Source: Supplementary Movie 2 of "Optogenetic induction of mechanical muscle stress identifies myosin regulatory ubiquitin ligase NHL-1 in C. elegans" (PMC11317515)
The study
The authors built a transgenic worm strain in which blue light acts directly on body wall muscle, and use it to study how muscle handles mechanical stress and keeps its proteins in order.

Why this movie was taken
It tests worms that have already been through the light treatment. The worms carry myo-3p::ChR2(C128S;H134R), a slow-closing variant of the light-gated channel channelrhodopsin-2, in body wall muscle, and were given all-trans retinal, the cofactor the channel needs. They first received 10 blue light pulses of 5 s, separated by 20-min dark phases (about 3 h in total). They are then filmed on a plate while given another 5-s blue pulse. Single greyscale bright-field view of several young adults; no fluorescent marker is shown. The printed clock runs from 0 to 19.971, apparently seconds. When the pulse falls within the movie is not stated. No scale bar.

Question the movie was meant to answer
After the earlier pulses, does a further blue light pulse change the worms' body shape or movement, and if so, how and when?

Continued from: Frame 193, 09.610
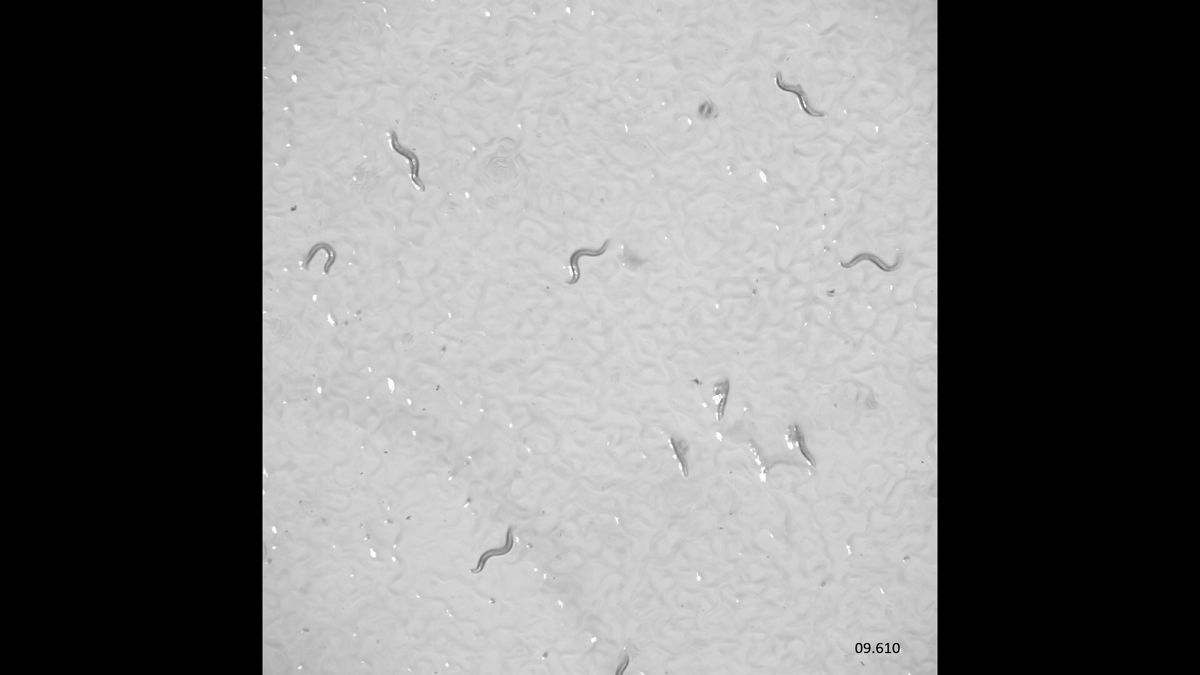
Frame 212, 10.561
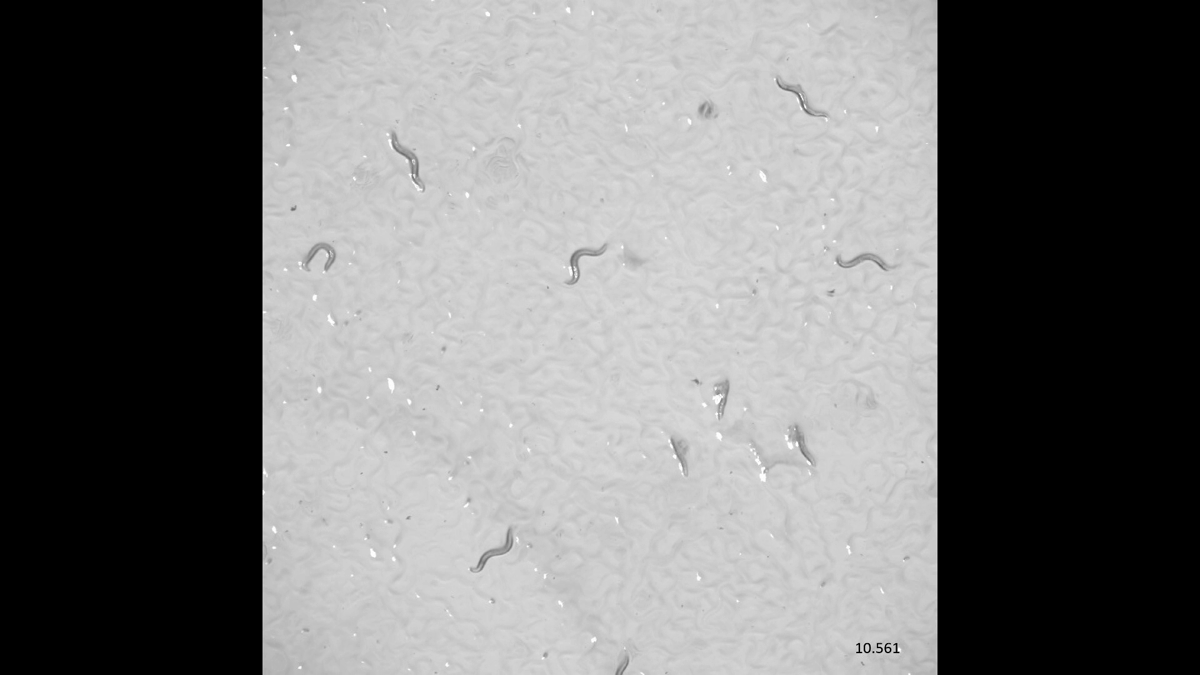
Motor neurons are regaining control of bending while the added light is still on, most clearly in the right-hand worm. Its leading end pushes inward and begins a new bend as its outer end slips off the old upward hook and follows the body's curve, about a tenth of a body length in just under a second. Muscle on opposite sides is therefore again taking turns to shorten further, passing a bend along the body in slow, steady crawling. The upper right worm also slides toward its lower end, with its upper end following, and the central worm creeps toward its thicker end.

The worm nearest the left edge starts to back up: its former leading end gives ground a little and its thin end bends into a small hook. The upper left and lowest worms change little.

The glints persist about 6 s after they appeared, so either the pulse exceeds 5 s on this clock or the added light does not mark its exact limits. The worms whose length can be followed are still contracted, so crawling has returned without release of the contraction.

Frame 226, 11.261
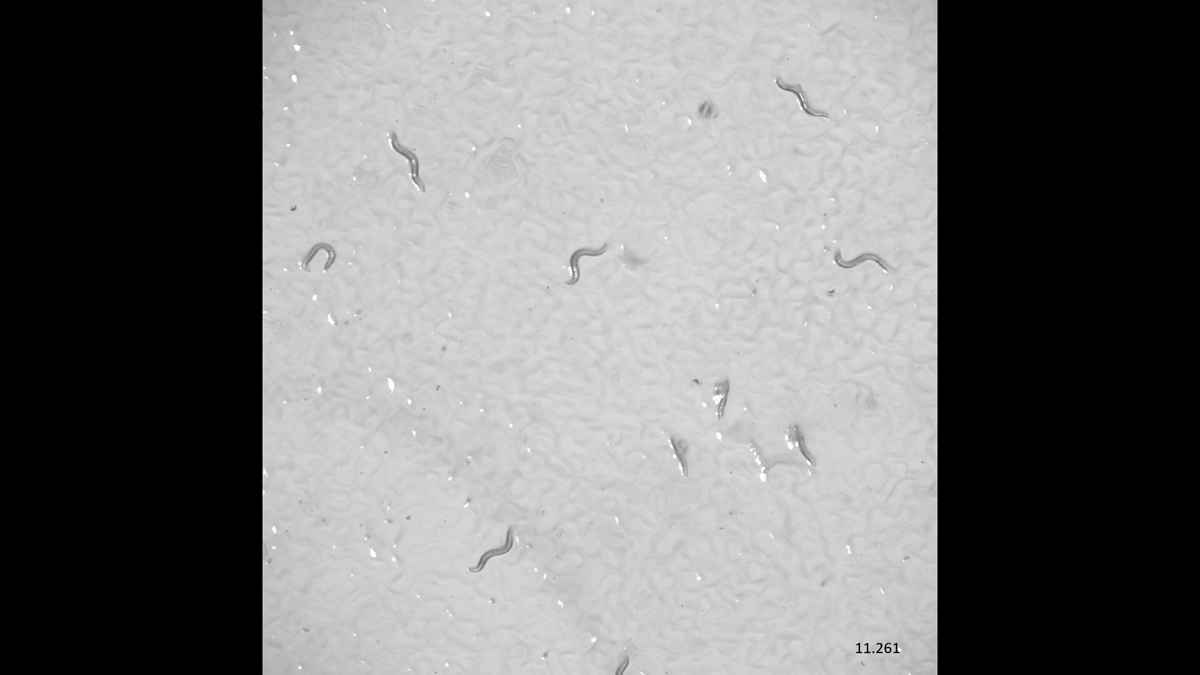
Motor neurons are now bending the leading end of the right-hand worm in a graded way while the added light persists, so contraction on both sides does not prevent one side from shortening more than the other. That end swings steadily sideways over the 0.7 s, turning a shallow curve into a clear hook, while the body behind it advances slightly. Muscle there is probably shortening on the inside of the hook as the opposite side lengthens. This is more steering or the start of a new bend than fast propulsion.

The upper left and lowest worms shift an end a little without gaining midline length, so this is rebending rather than relaxation. The upper right and central worms nearly pause, so their movement is not yet sustained crawling. The left-edge worm continues to back up very slowly and its thin end stays hooked; the cut-off worm and the three partly buried ones stay put. About 6.7 s after the light appeared there is still no shared release, and movement is returning worm by worm in contracted bodies.

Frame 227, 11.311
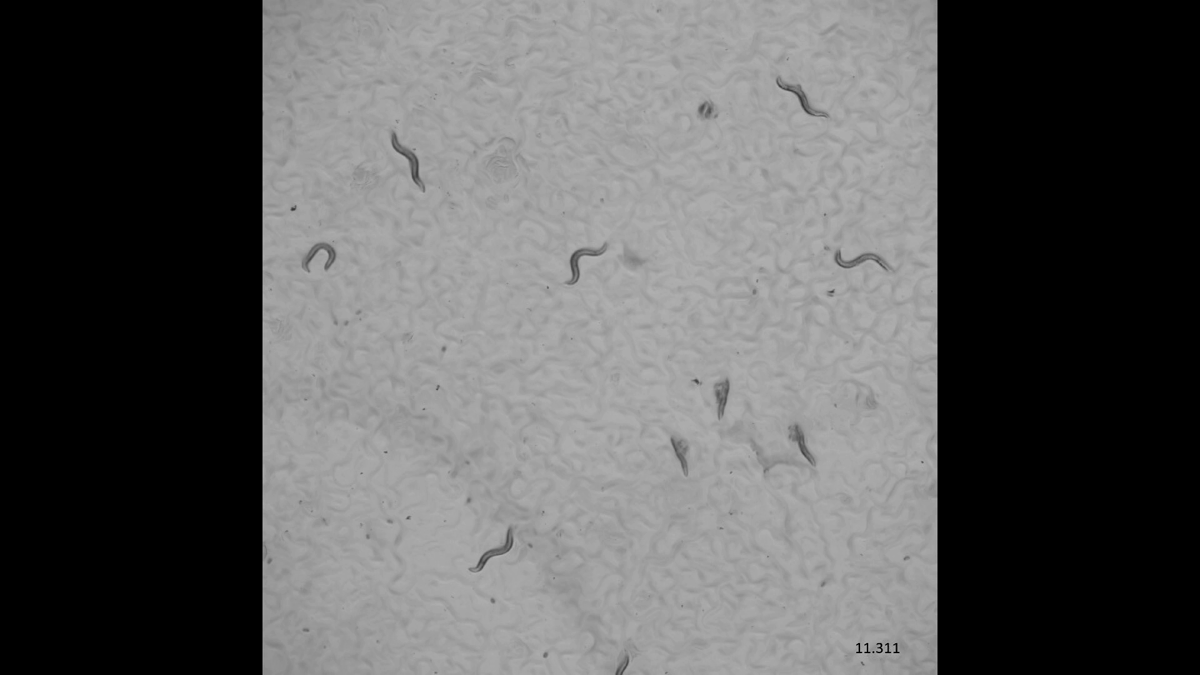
The blue pulse has probably just ended, but body wall muscle has not responded. Within 50 ms the added light and its glints vanish together, while all six whole worms and the cut-off one keep the same length and bends, including the new hook at the right-hand worm's leading end. Even fast channel closure would leave muscle needing to repolarise, pump calcium back into its stores and release its cross-bridges before the cuticle and body pressure could lengthen the worm.

The added light lasted about 6.75 s on this clock. In the companion movie of worms given a single pulse, it lasts about 5.2 s on the same kind of clock, so the light itself was probably on longer here. Either way, the partial return of crawling came before light-off.

The comparison starts now. Quick re-lengthening within a second or two, as with ordinary ChR2(H134R), which relaxes with a time constant near 1 s (PMC5794093), would mean light had been sustaining the contraction. Persistent shortness would fit channels that stay open in the dark.

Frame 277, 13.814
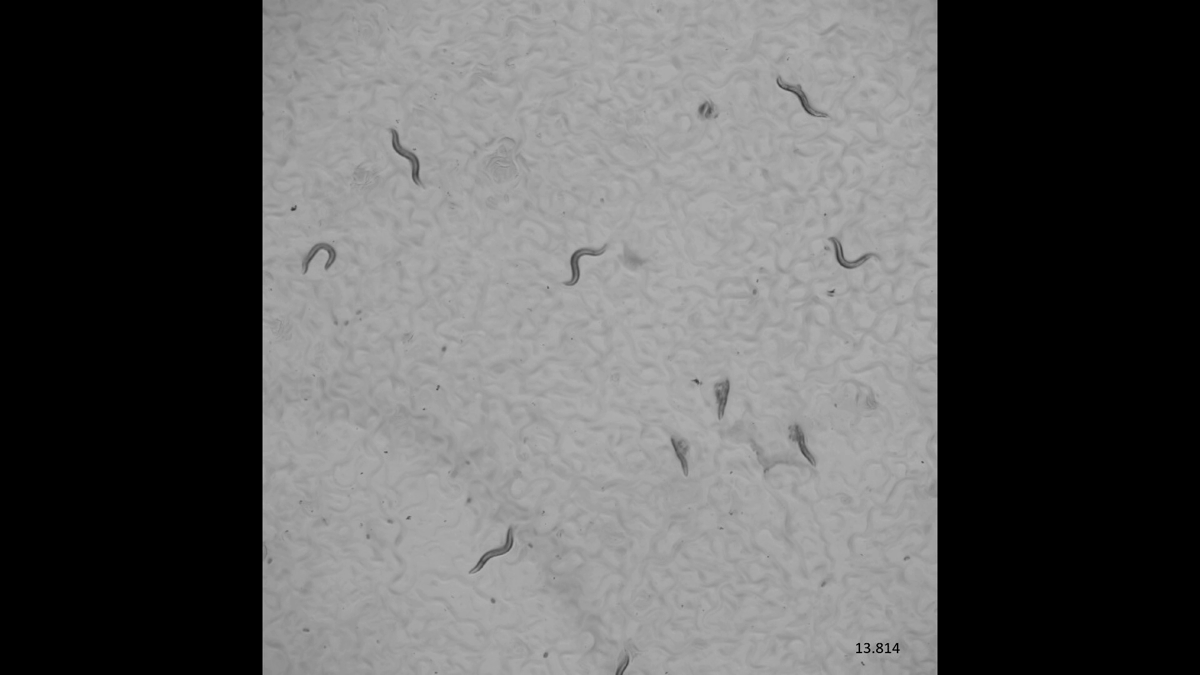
Light-off brings no release of body wall muscle. About 2.5 s after the pulse probably ended, the upper left, central, upper right and lowest worms remain about 6 to 14% shorter than before the light, most are visibly thicker, and the three partly buried worms keep their contracted shape unchanged. This is what slow-closing channels still open in the dark should do; a fast-closing channel would have let the muscle relax within this time.

Within this contracted state motor neurons keep regaining control worm by worm. The right-hand worm now crawls clearly: its leading end lifts out of the new hook and advances, the deep bend shifts back along the body, and the rear follows the same curve. It covers roughly a fifth of a body length, faster in the second half.

The upper left worm slides slightly toward its upper end late in the interval, its lower end trailing. The lowest worm straightens the small hook at its lower end, and the worm nearest the left edge pushes its thin end out a little as it continues to creep backward. The rest barely change. Motor input is therefore probably strong enough to add bends to the held contraction, but only slow propulsion results.

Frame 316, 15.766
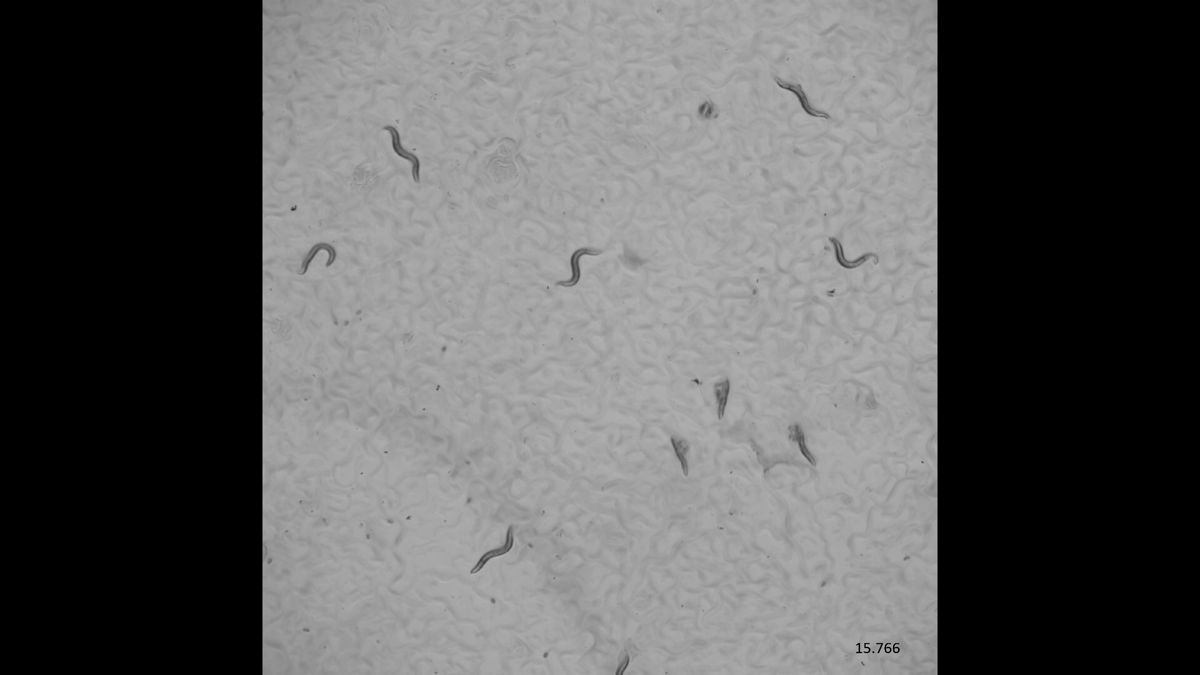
Motor neurons move more worms, now up to about 4.5 s after light-off, though crawling is still slow and intermittent and the bodies stay short. The central worm turns its earlier creep into steady progress: its thicker end advances by roughly an eighth of a body length while its thin end follows the same curve. The upper left worm moves by a similar amount, bending and pushing its upper end forward as its lower end trails, so both are moving along their bodies rather than simply lengthening.

The right-hand worm, which crawled clearly before, nearly stops. Its inward end and middle stay put while its outer tip curls, perhaps a pause or the start of a reversal.

The upper right worm's ends edge apart. Most of this is straightening; its midline gains at most a few percent, well short of its length before the light. The left-edge worm keeps moving slowly backward: its thin end pushes outward and curls while its former leading end gives ground. The lowest, cut-off and partly buried worms barely change.

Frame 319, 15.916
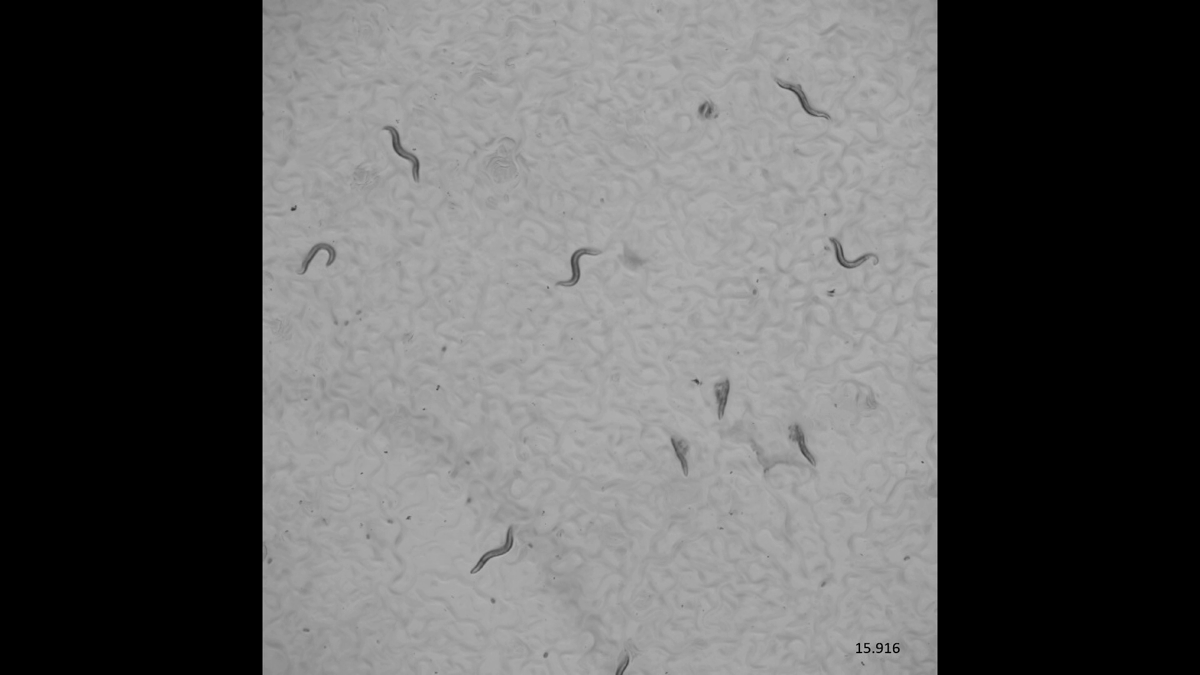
Body wall muscle keeps the same balance over this 0.15 s, about 4.6 s after light-off. No worm changes length, bends or position beyond the flicker, so there is neither a sudden release of the held contraction nor a renewed one.

The stillness does not mean that movement has stalled. At its recent pace, the central worm would advance only about a hundredth of its length in this time, too little to see. The right-hand worm keeps its middle bend and curled outer tip, so its muscles are still holding opposite sides at different lengths. This fits a pause under motor neuron control, but a reversal would have to show the body sliding back toward that tip, and it has not.

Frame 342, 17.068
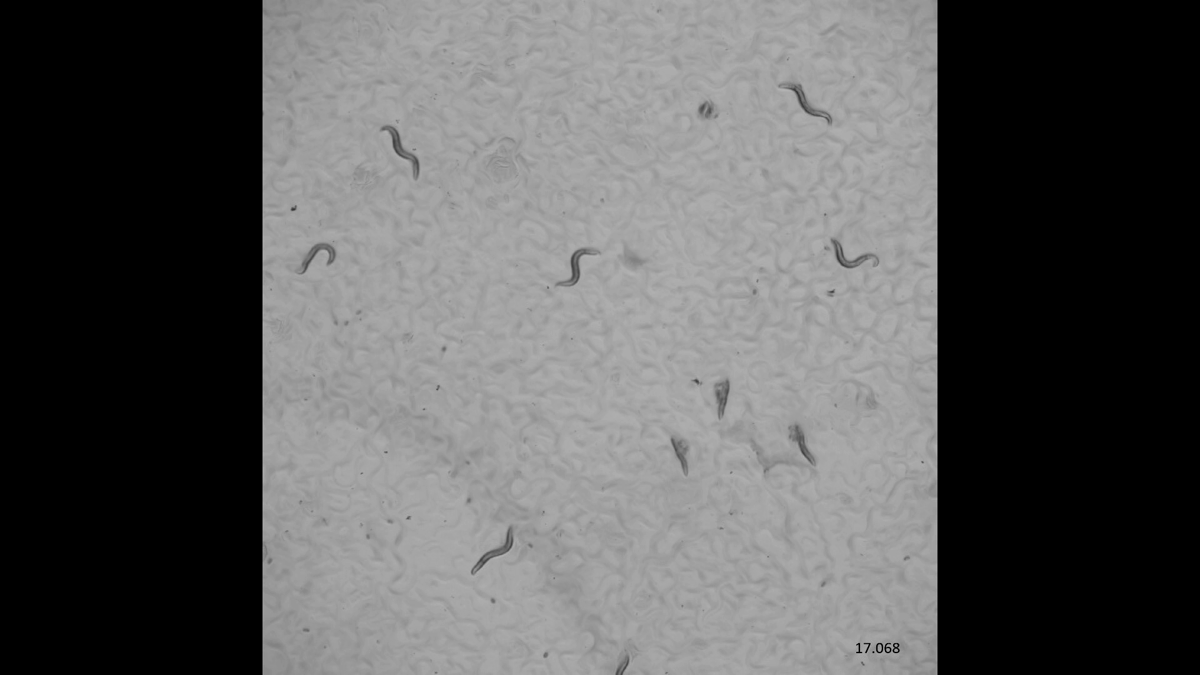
Motor neurons increasingly shape body wall muscle in the upper right worm, about 5.8 s after light-off. Both its ends swing steadily and the bend near each becomes deeper, while the body slides a little toward the lower end. Muscle there is probably shortening on one side as the opposite side lengthens. Its end-to-end span falls again, so its earlier widening was not the start of a continuing release; rebending explains the new change better than renewed shared contraction.

The right-hand worm opens its outer tip's tight curl a little, and its body slips marginally toward that tip. This weakly supports a slow reversal. The left-edge worm continues its slow backward slide and the upper left worm moves slightly along its curve, while the central worm slows to a slight creep and the lowest, cut-off and partly buried worms barely change. Bends are therefore returning without sustained fast propulsion. Because the bodies are still short, muscle tone held by lingering channel current probably contributes, although ordinary pausing cannot be excluded.

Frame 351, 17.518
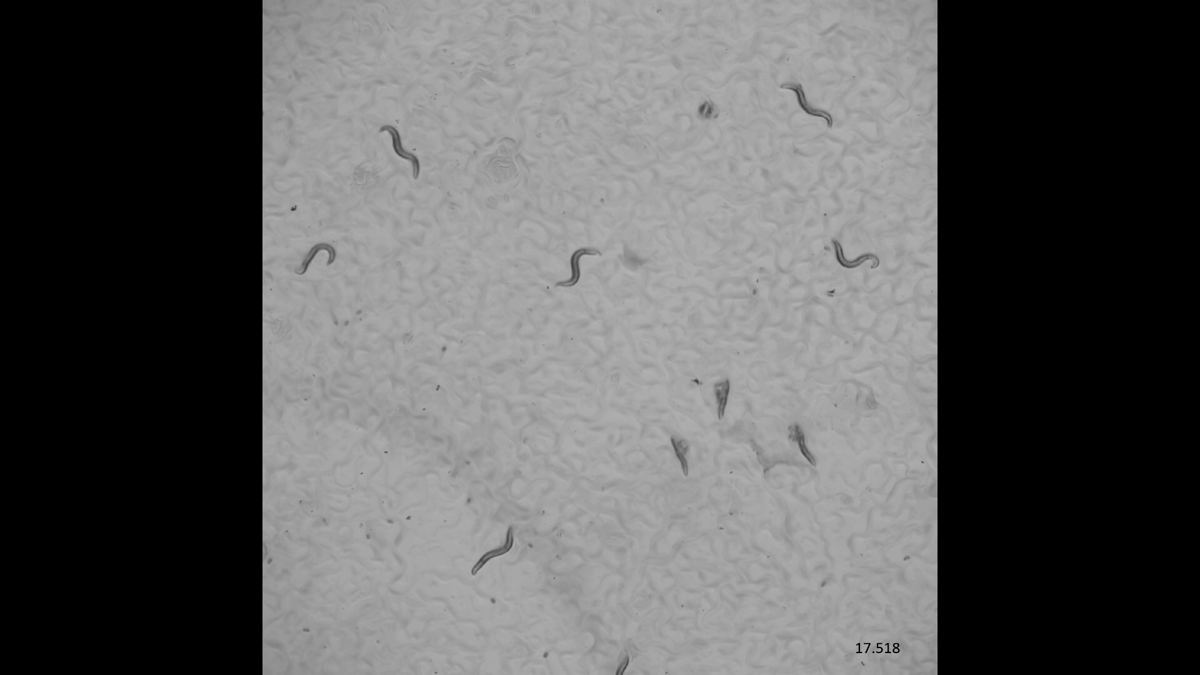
Motor neurons are probably now driving the right-hand worm into a slow reversal, about 6.2 s after light-off. Its inward end, which led the earlier crawl, gives ground slightly but steadily along the body's curve, while the outer end pushes outward around its hook. One end trails as the other advances, which supports the reversal only weakly suspected before and argues against shared contraction, which would draw both ends in. Body wall muscle can therefore probably support movement in either direction after the pulse, although the distance covered is tiny.

The upper right worm's swing gives way to a small slide toward its lower end, its upper end trailing, so its recent rebending may be passing into propulsion. The upper left worm edges toward its upper end. The left-edge worm's slight shift toward its unhooked end is barely above the flicker, and the others hold still. Recovery remains slow and worm by worm, with no late shared release.

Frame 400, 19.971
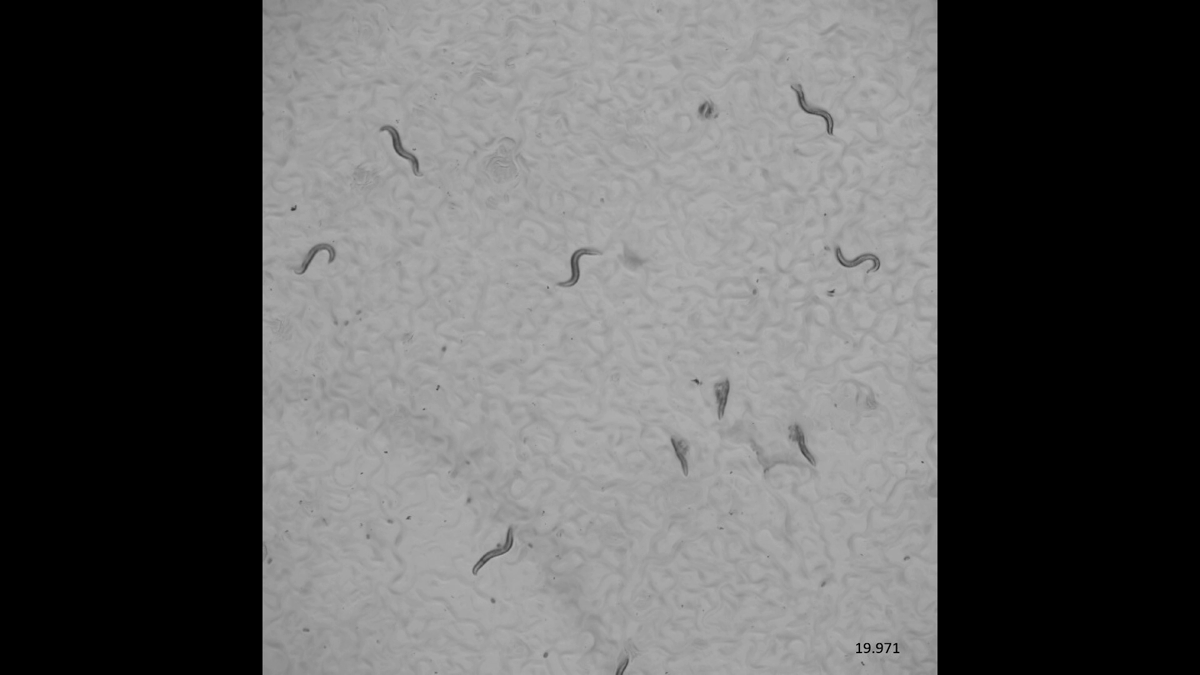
The lowest worm lays an egg: at about 17.6 s, between one frame and the next, a small round body appears beside the middle of its otherwise still body and stays there. The position fits the vulva. This is about 6 s after light-off, so it is not a response to the light going off; pressure from the held contraction may have helped expel it, since in the companion movie several worms push out eggs soon after their single pulse. One egg could also be spontaneous.

Motor neurons now drive clear propulsion in two worms, with bends passing along their bodies. The upper right worm's lower end advances by roughly an eighth of its length while its upper end unhooks and follows. The right-hand worm's inward end keeps retreating along its curve as its outer end pushes further around a deepening hook, which firms up the reversal. The left-edge worm also keeps creeping backward; it has not resumed forward crawling. The upper left worm mainly rebends its lower end, and the central and cut-off worms nearly hold still.

The worms have not returned to their earlier length: in those measured clearly, the midline is still about 7 to 15% shorter than before the light, and the partly buried worms keep their contracted shape. After ten earlier pulses, muscle therefore still contracts with light and holds that contraction in the dark, while allowing slow crawling. Without unpulsed worms filmed alongside, any weakening cannot be judged firmly.

